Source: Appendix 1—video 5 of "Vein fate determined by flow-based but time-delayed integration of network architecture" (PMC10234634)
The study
The authors film living vein networks of the slime mold Physarum polycephalum as they reorganize spontaneously, measuring vein radius and the flow inside to study how the two are related. Vein walls contract rhythmically and move the cytoplasm.

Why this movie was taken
It is one of the close-up data sets, covering veins #E, #F and #G (not labelled in the frames). The network grew between two agar layers; no treatment is described. Single-panel bright field, no fluorescent marker; particles naturally in the cytoplasm are used to measure flow velocity. Frames come in sequences of 5 at 60 ms and 1 at 2.5 s; the long exposure typically appears as a bright flash, which is an imaging effect. Stated scale 1.06 µm per pixel (unsure whether it holds for this 720-pixel file). The printed clock runs from 0:00:00 to 0:03:12 (h:m:s); the paper analyses these veins for over 100 min, so it is unsure whether the clock is real time or the file is an excerpt.

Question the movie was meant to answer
How do vein radius and internal flow behave over time in these connected veins?

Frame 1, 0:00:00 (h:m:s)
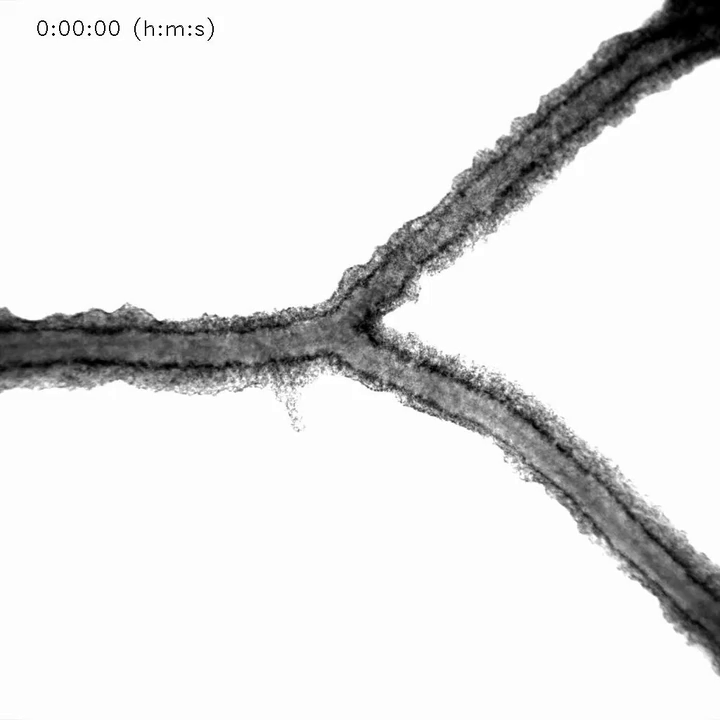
These three veins belong to a single giant cell, the multinucleate plasmodium of *Physarum*, and meet at one Y-junction. Each vein is a tube of gel-like ectoplasm around a core of fluid endoplasm. In *Physarum* generally, actomyosin in the wall contracts about every one to two minutes, driving cytoplasm back and forth through the network and carrying nuclei, organelles and nutrients. Because the lumens join, the fluid entering the junction must leave through another vein or be taken up by wall expansion, so no vein's flow is independent. The experiment asks how each vein's radius changes alongside the flow it carries, using natural cytoplasmic particles as tracers.

At the start all three veins are open and connected: dense lines mark the inner wall on both sides of a continuous lumen, and their calibres are broadly similar. A granular, lobed ectoplasmic layer surrounds them. The straighter branch has the coarser, more granular lumen; the curved branch looks smoother and more transparent, perhaps because its contents are thinner or moving faster, which one frame cannot settle. The third vein bears a thin, sparse spur near the junction, probably a small protrusion or the remnant of one. Flow direction and contraction phase are not yet readable.

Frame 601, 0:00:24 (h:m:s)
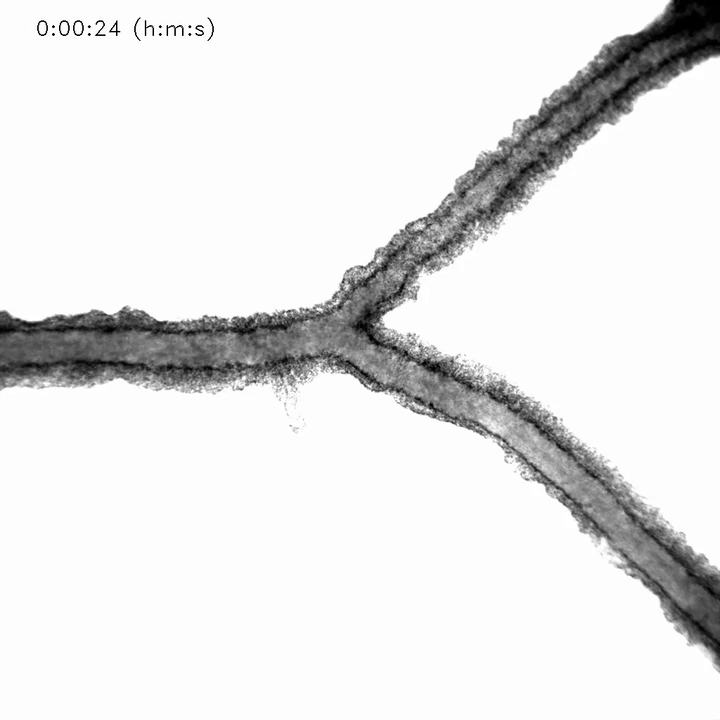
All three veins swell and shrink together, the first sign of one contraction rhythm shared through the network. Their outer margins are widest at about 0:00:11 and then draw in, while their lumens widen slightly until about 0:00:17 before narrowing again. The straight branch's lumen pales, darkens, then pales once more as its inner wall lines draw together. The curved branch instead ends paler than it began and slightly wider near the junction, so lumen darkness does not follow calibre in the same way everywhere.

Flow can be read when it is slow enough for granules to be matched between exposures. In the curved branch, endoplasm turns from moving away from the junction to moving toward it near 0:00:13, and it still creeps toward the junction at 0:00:20. The straight branch's contents are therefore not simply passing into the curved one. The vein across the junction turns from outflow to inflow near 0:00:16. Granules over the straight branch's lumen hardly move, so a layer of stationary gel probably overlies its stream.

The clock probably shows playback time. If the stated exposure sequence holds, nearly four minutes have passed, little more than one contraction cycle. The junction stays open and the spur has not grown.

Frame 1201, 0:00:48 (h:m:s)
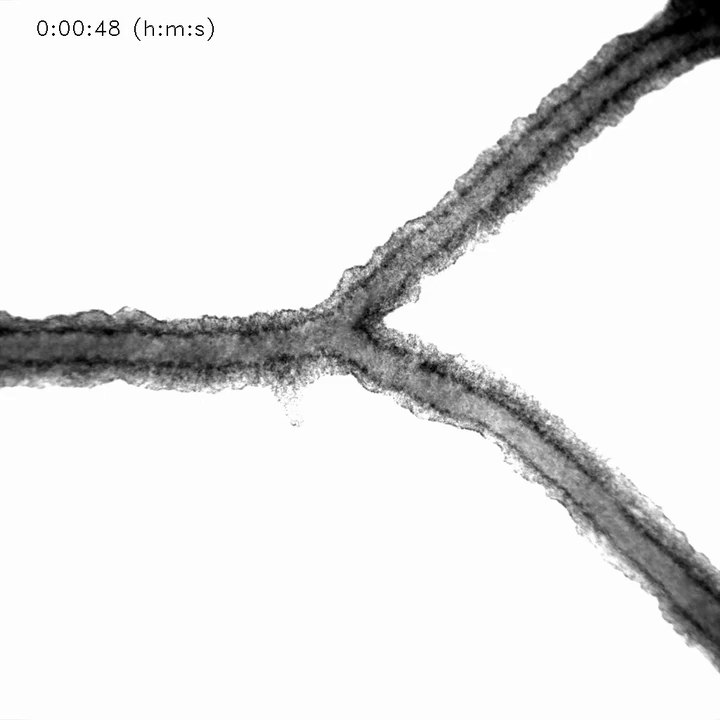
The contraction rhythm repeats in all three veins at once. Their outer margins swell at about 0:00:29, draw in, and swell again by 0:00:48, roughly 18 clock seconds apart, or nearly three minutes if the stated exposure sequence holds. The straight branch's lumen darkens around the first swelling, pales, then darkens a little by the end. This repeat supports rhythmic wall contraction over lasting collapse.

Beneath the swings, the lumens of the other two veins narrow slowly. In the vein across the junction, the inner wall lines end about a tenth closer together than at the start of the interval, although its outer edge is back at a peak. The curved branch loses the width it had gained. Because all outer margins swell in step, this is not fluid simply traded for a relaxing straight branch. Slow thickening of the gel-like wall would fit better, though softer wall lines leave the small changes uncertain.

Endoplasm in the curved branch stops creeping toward the junction and turns away from it near 0:00:25. In the vein across the junction it turns from outflow to inflow near 0:00:34, slowing smoothly through zero, as shuttle flow does. Granules over the straight branch's lumen remain stationary. The spur looks sparser but keeps its length.

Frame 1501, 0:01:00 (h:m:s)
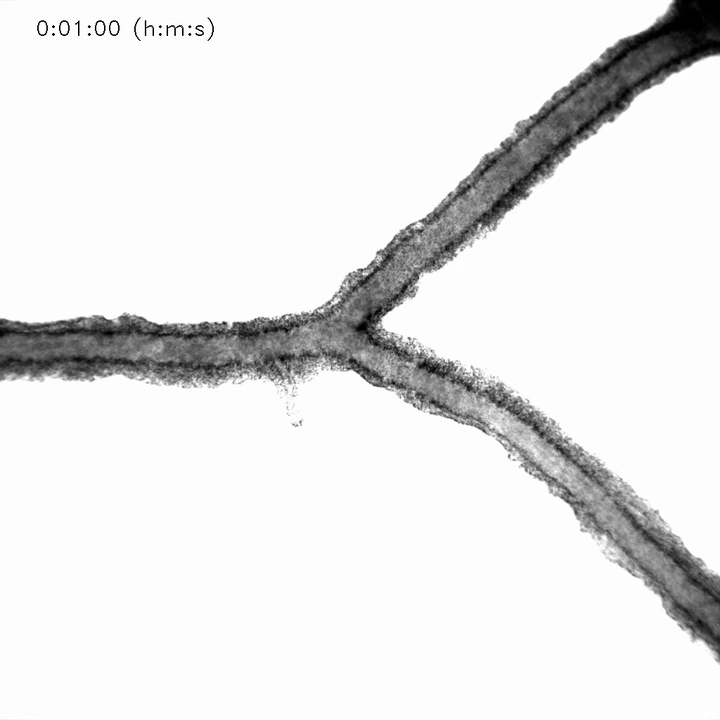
The straight branch is opening its lumen. Its inner wall lines move apart by about a fifth and become crisper, the widening is evident by mid-interval, and it persists, unlike the contraction swings. Granules over the lumen, nearly motionless until now, begin to change between exposures, so the stationary gel there is probably thinning and exposing the stream. Gel liquefying into endoplasm would explain both signs, although a focus change could sharpen the lines. The outer margin also draws in and smooths, but all three veins' margins fall together here from their peak at 0:00:48, so much of that is the contraction rhythm.

The vein across the junction has lost outer width in the same swing and has a slightly narrower lumen. The curved branch has narrowed modestly, retaining a thick fringe on its inner side. Its endoplasm creeps away from the junction and then back toward it between about 0:00:53 and 0:00:56, moving only slightly, while the straight branch's channel opens. Neighbouring veins are thus diverging in calibre, possibly as flow is redistributed, but these slow displacements cannot show how much each vein carries at full speed.

The spur persists at similar length and looks better defined.

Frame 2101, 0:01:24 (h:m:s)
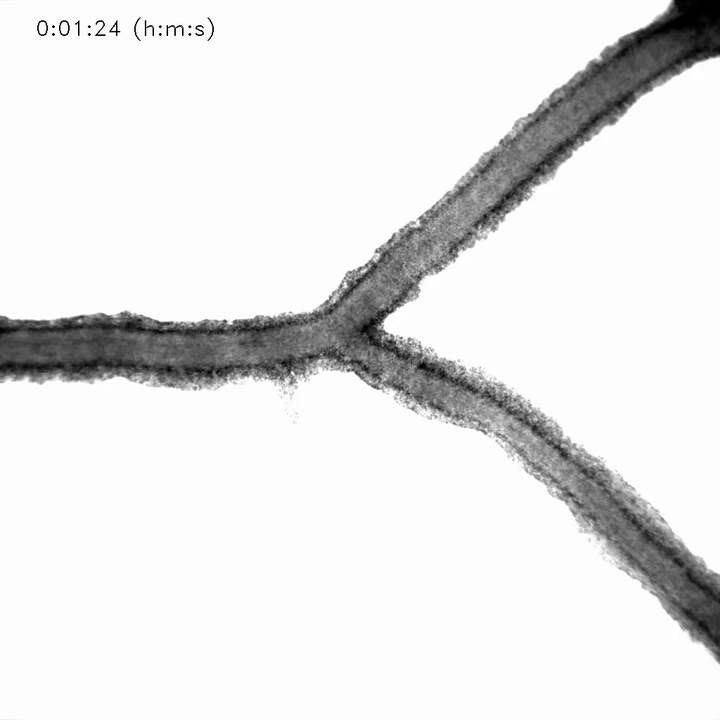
The two veins forming the through-route now share a wide lumen, while the curved branch falls behind. In the vein across the junction, the inner wall lines move apart by about a fifth and the lumen ends darker, yet the outer width only swings with the contraction rhythm. Its gel layer has therefore thinned from the inside, probably by partial conversion to endoplasm or by compression as the lumen fills. This reverses the narrowing noted earlier there.

The straight branch still pales and darkens but stays wide, which strengthens the case for slower remodelling beneath the contractions. The fine texture over the lumens of both wide veins is also less stationary than before, as expected if gel above and below the stream has cleared. The curved branch keeps a narrow lumen and a stationary texture, even though its contents darken overall; near 0:01:15 its endoplasm is still moving slowly away from the junction, so it is not cut off.

Faint lengthwise streaks in the vein across the junction suggest fast streaming. Flow-induced shear might favour the wider route, but that remains a guess. The spur ends fainter, though it has fluctuated before.

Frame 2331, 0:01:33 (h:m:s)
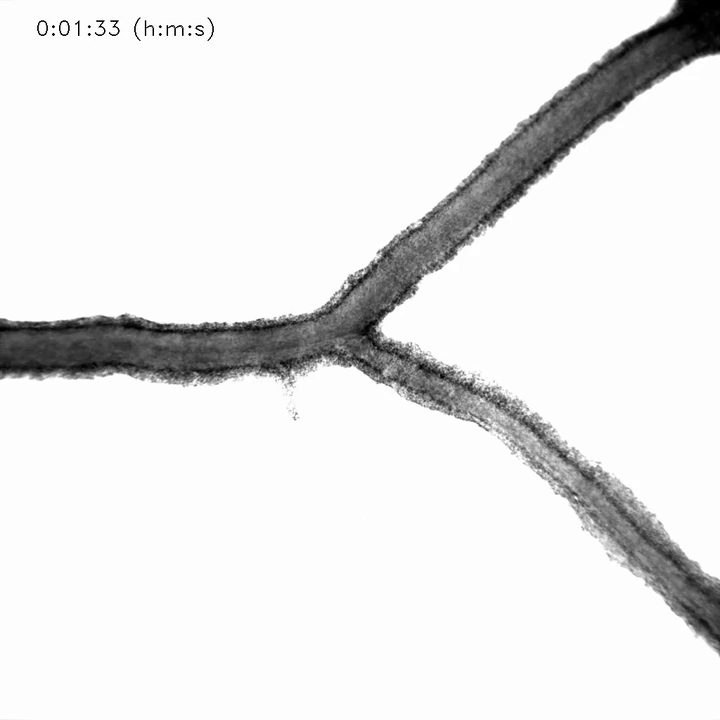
Endoplasm runs through the two wide veins and then turns round. A small clear body, probably a vacuole, races along the vein across the junction toward the fork near 0:01:30. Slower granules then show the straight branch reversing near 0:01:32, from flow away from the junction to flow toward it. Both lumens darken while endoplasm runs from the shared vein into the straight branch, so the darkening accompanies filling by that inflow.

The wide veins keep their lumen calibre while their gel fringes thin and outer margins smooth. That thinning falls in the drawing-in phase of the contraction rhythm, so it need not mean further conversion of wall gel to endoplasm.

The curved branch narrows beyond that rhythm. Its lumen tightens by about a fifth, its middle stretch stays pale and its outer margin draws in markedly, so it is probably losing cytoplasm overall, not just exchanging lumen for gel wall. Streaks in the junction bend from one wide vein into the other, past the curved branch's mouth, suggesting that streaming mostly bypasses it. Reduced shear there might favour shrinkage, but cause and effect cannot be separated here. The spur persists.

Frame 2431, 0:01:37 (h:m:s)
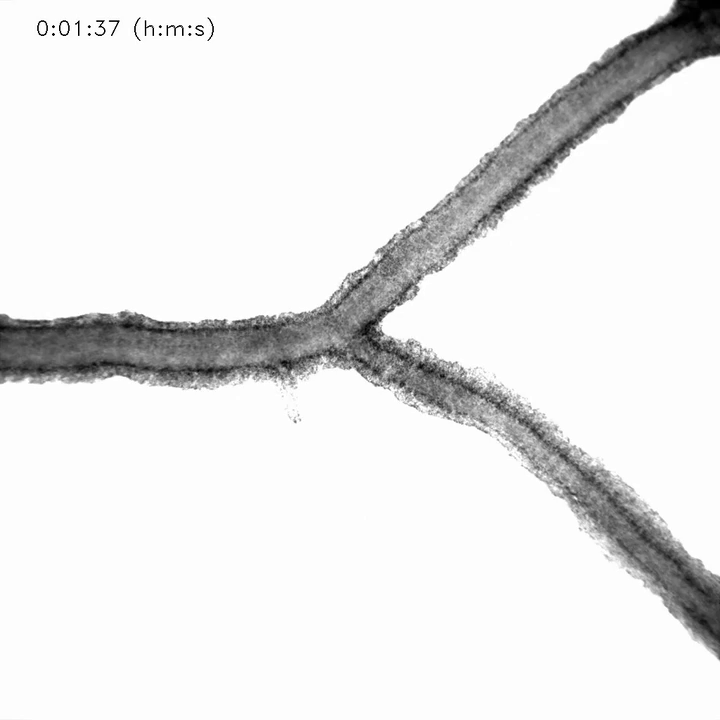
The two wide veins have switched to outflow and then slow toward the next turnaround of shuttle flow. Near 0:01:34 a clear body, probably a vacuole, lies in the straight branch beside the junction, then a similar one lies far along the vein across it, so endoplasm is probably leaving the fork fast. The streaks bending through the junction persist early on, then fade into separate granules. By the end granules in the shared vein shift only slightly outward between exposures, and those in the straight branch barely move.

The straight branch's lumen pales steadily while its inner wall lines stay wide apart, and the vein across the junction pales less. Cytoplasm has probably drained in depth, or its granules have thinned out, without much narrowing in the image plane. Meanwhile the outer margins of all three veins swell and the gel fringes thicken, so a paling lumen does not mean that the whole vein is shrinking. The fringe thinning seen before was at least partly cyclic.

The curved branch stays narrow. Its outer margin swells with the others and its contents remain granular near the junction, so it is not cut off. The bypass suggested earlier may apply only to one flow phase.

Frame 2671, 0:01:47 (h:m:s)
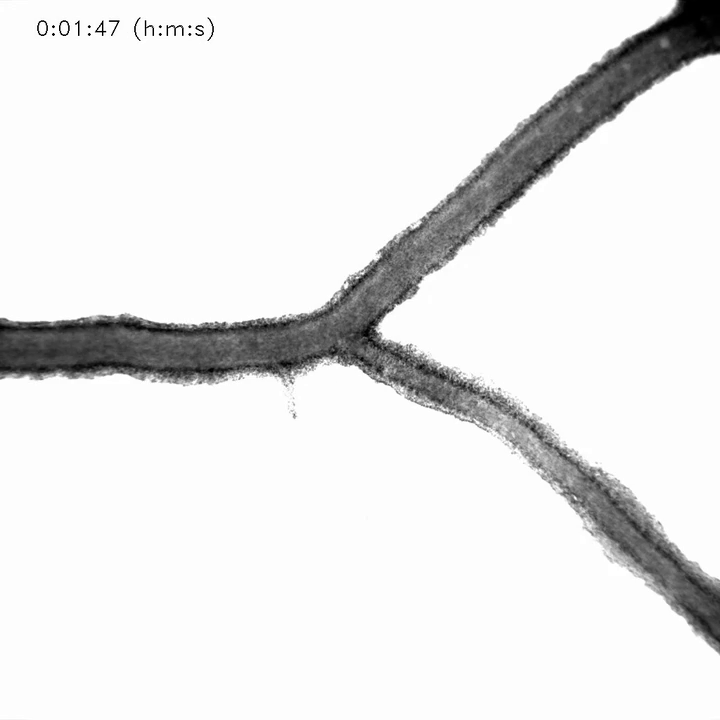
The two wide veins refill by inflow from the vein across the junction into the straight branch. Clear bodies, probably vacuoles, can be followed: one enters along the shared vein near 0:01:41, passes the junction and travels up the straight branch to its far end, slowing there; several more take the same route from about 0:01:46. None is seen entering the curved branch, so the main stream bypasses it during this inflow.

Both wide lumens darken, but their inner wall lines stay about as far apart and their gel fringes thin as the outer margins draw in. Their cytoplasm has probably gained depth or granule density. The earlier paling was therefore reversible drainage. A brightness change alone is unlikely, because the curved branch's middle stretch stays pale. Flow pulses within the inflow: granules are resolved at first, lengthwise streaks then bend from one wide vein into the other, and the streaks soften by the end.

The curved branch narrows slightly in its lumen and clearly in its outer margin, although part of the latter is the shared contraction swing. Its lumen remains continuous.

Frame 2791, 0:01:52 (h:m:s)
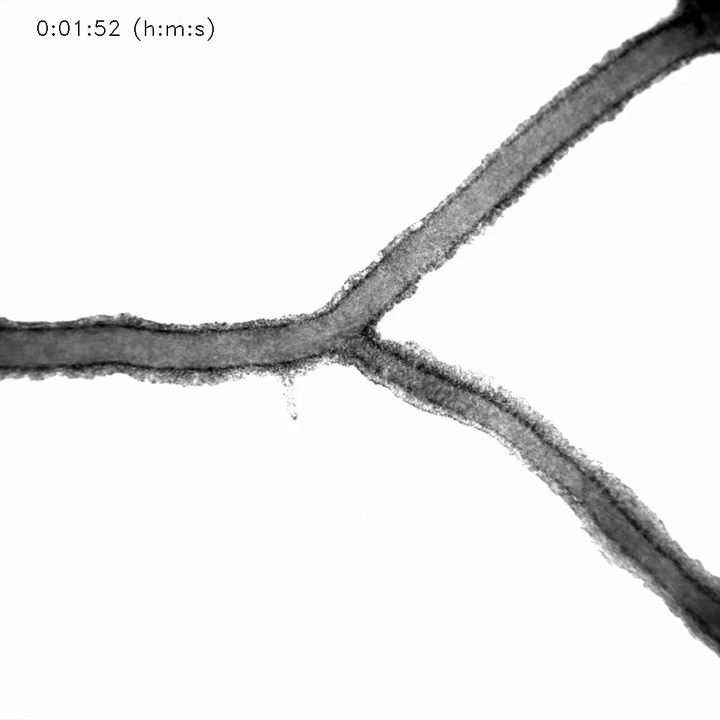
Shuttle flow reverses in the two wide veins, and they enter another emptying phase. Near 0:01:49 granules in all three veins slow almost to a stop. Clear bodies, probably vacuoles, that had travelled up the straight branch's route are then replaced by ones lying along that branch and, moments later, moving outward through the vein across the junction. Endoplasm now runs from the straight branch into the shared vein.

The straight branch holds its dark endoplasm until the turnaround, then pales quickly, and the shared vein pales less, mainly near the junction. The straight branch's inner wall lines end slightly closer together, as wall contraction would produce. It pales most toward the junction and stays dark at its far end, so granule-poor endoplasm may also be streaming through. Streaks bending between the wide veins fit this outflow.

Meanwhile the curved branch's pale middle stretch darkens a little, and opposite changes in connected veins argue against a lighting shift. Some endoplasm may be entering it, through the junction or from its far end. Its lumen stays narrow but shrinks no further and its outer margin begins to swell, so part of the loss I called net was cyclic.

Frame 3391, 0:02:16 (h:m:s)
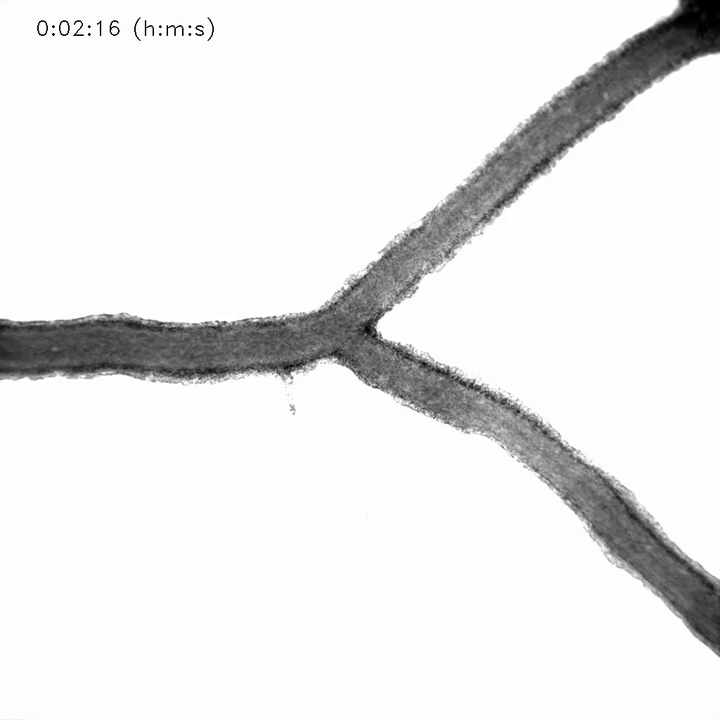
The curved branch recovers, reversing the decline I had followed. From before mid-interval to about 0:02:12 its lumen widens steadily, by about half near the junction, while the thick fringe on its inner side thins. It stays wide as its contents pale and darken again, so this is more than one contraction's filling. The stationary texture over its lumen also gives way to changing granules, as had happened when the straight branch opened. Some wall gel has probably become endoplasm.

Flow at the junction is readable in places. From about 0:02:01 to 0:02:04 clear bodies, probably vacuoles, enter along the shared vein and run up the straight branch; none is seen turning into the curved branch, so its recovery has no visible supply from them. Flow nearly stops near 0:02:05.

The vein across the junction ends darker and slightly wider, while the straight branch keeps nearly the same lumen. Around 0:02:11 all three lumens pale strongly, then darken again. Their outer margins swell during that paling, so a lighting change alone is unlikely.

My earlier reading that the network was committing to one through-route was premature: shrinkage here is reversible. Whether streaming or widening came first is open.

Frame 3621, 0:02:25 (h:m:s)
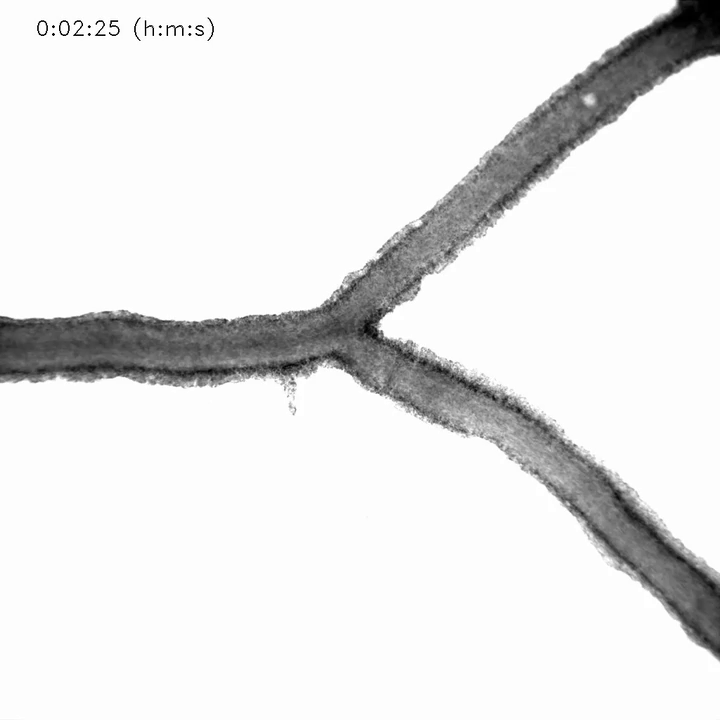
The recovered curved branch now takes part in streaming through the junction. Near 0:02:20 small clear bodies, probably vacuoles, move along it toward the fork, and one probably crosses into the straight branch, slows there and turns back. Shared-vein granules have already turned from inflow to outflow, so the straight branch reverses slightly later and is briefly supplied by the curved one. By the end endoplasm is leaving the fork.

All lumens darken with endoplasm to mid-interval, then pale again, most in the curved branch's middle stretch, while outer margins swell and the fringes grow more lobed. The curved branch's lumen stays at least as wide as before, so there is no return to its shrinkage. Because the lumens change nearly together, part of the difference may be lighting.

The vein across the junction develops a dark band along its axis, flanked by paler layers and leading back toward the fork's apex. Probably the two branches' streams run side by side here with little mixing, as laminar flow would allow, which fits the outflow. A larger clear body appears at the straight branch's far end.

The spur becomes denser without lengthening, so it has probably taken in some cytoplasm rather than being resorbed.

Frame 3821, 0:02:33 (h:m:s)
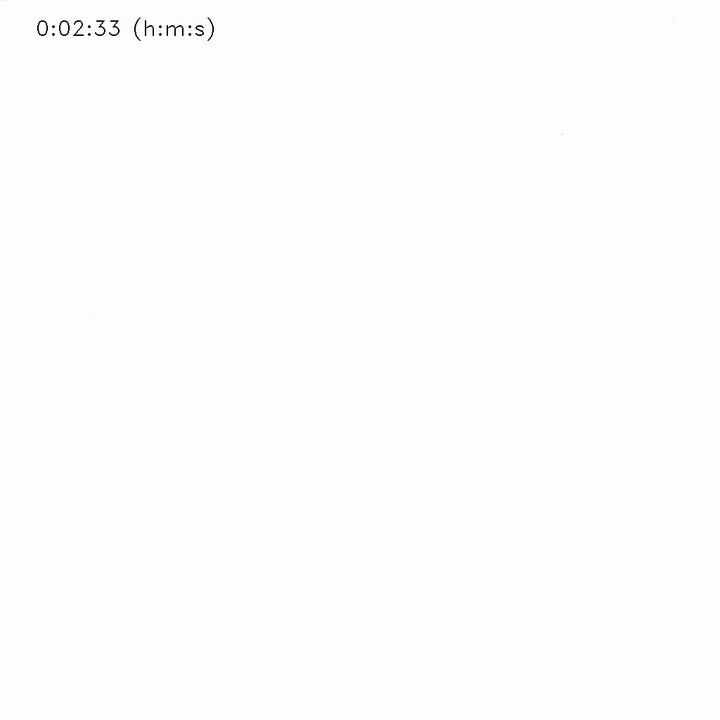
A single vacuole shows shuttle flow reversing and changing route. This clear body runs down the straight branch, passes the junction and travels outward through the shared vein, slowing near its far end at about 0:02:26. It then returns toward the fork and enters the curved branch at about 0:02:27. Endoplasm drawn from one branch can thus be delivered to the other in the next half-cycle. The inflow continues until the straight branch turns back toward the junction near 0:02:31.

The axial band in the shared vein disappears as flow turns inward, lengthwise streaks return, and the lumen then becomes more uniformly dark. Side-by-side streaming, if that caused the band, is thus limited to the outflow phase.

The straight branch pales early while its gel fringe thickens, then darkens as endoplasm returns. Its lumen ends very slightly narrower, so a slower narrowing may be starting beneath the contractions. The curved branch also ends darker and keeps its recovered width, while its outer margin falls with the rhythm.

The spur thins until its tip is nearly detached, so the filling I suggested did not last. The blank final frame is the long-exposure flash, and the veins' state in that frame is hidden.

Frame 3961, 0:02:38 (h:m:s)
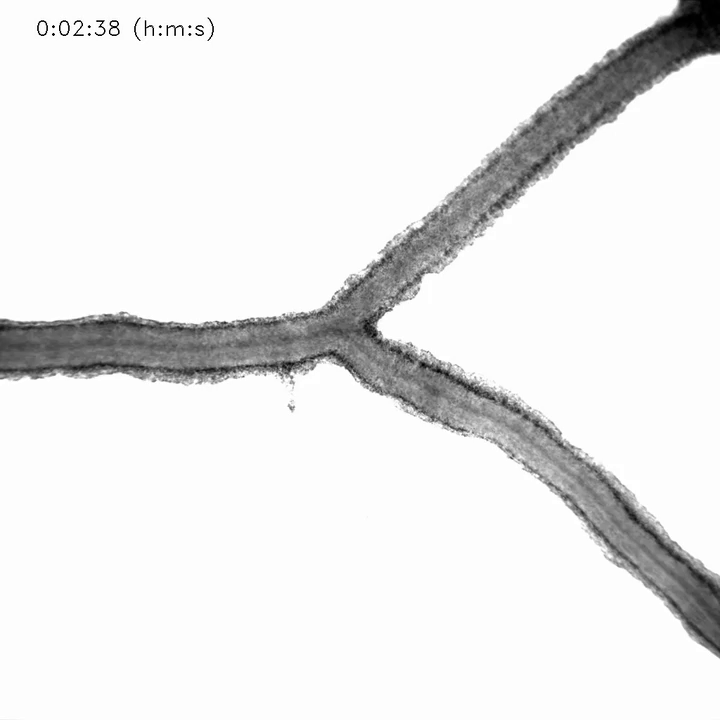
The network empties again by outflow through the vein across the junction, and the axial stream there returns with it. After the flash all three veins are open and dark with endoplasm. In the shared vein, granules and faint clear bodies start drifting away from the fork near 0:02:34, gaining speed step by step, as at the start of a shuttle-flow half-cycle. Paling then begins in all three veins at nearly the same time. By the end the shared vein and the curved branch's middle stretch have paled strongly and the straight branch least. This unequal change, during measured outflow, fits cytoplasm moving out better than a lighting change.

The dark band again trails from the fork's apex, while lengthwise streaks appear in the curved branch. One explanation is that granule-rich layers along the branches' facing walls merge at the apex and run down the middle of the shared vein. The outward drift agrees with that, though a denser core within a single stream could look similar.

The straight branch ends with a thick, lobed fringe outside clearer inner wall lines, consistent with some endoplasm staying gelled, and its lumen is slightly narrower than at the start of the interval. The spur's sparse remnant persists.

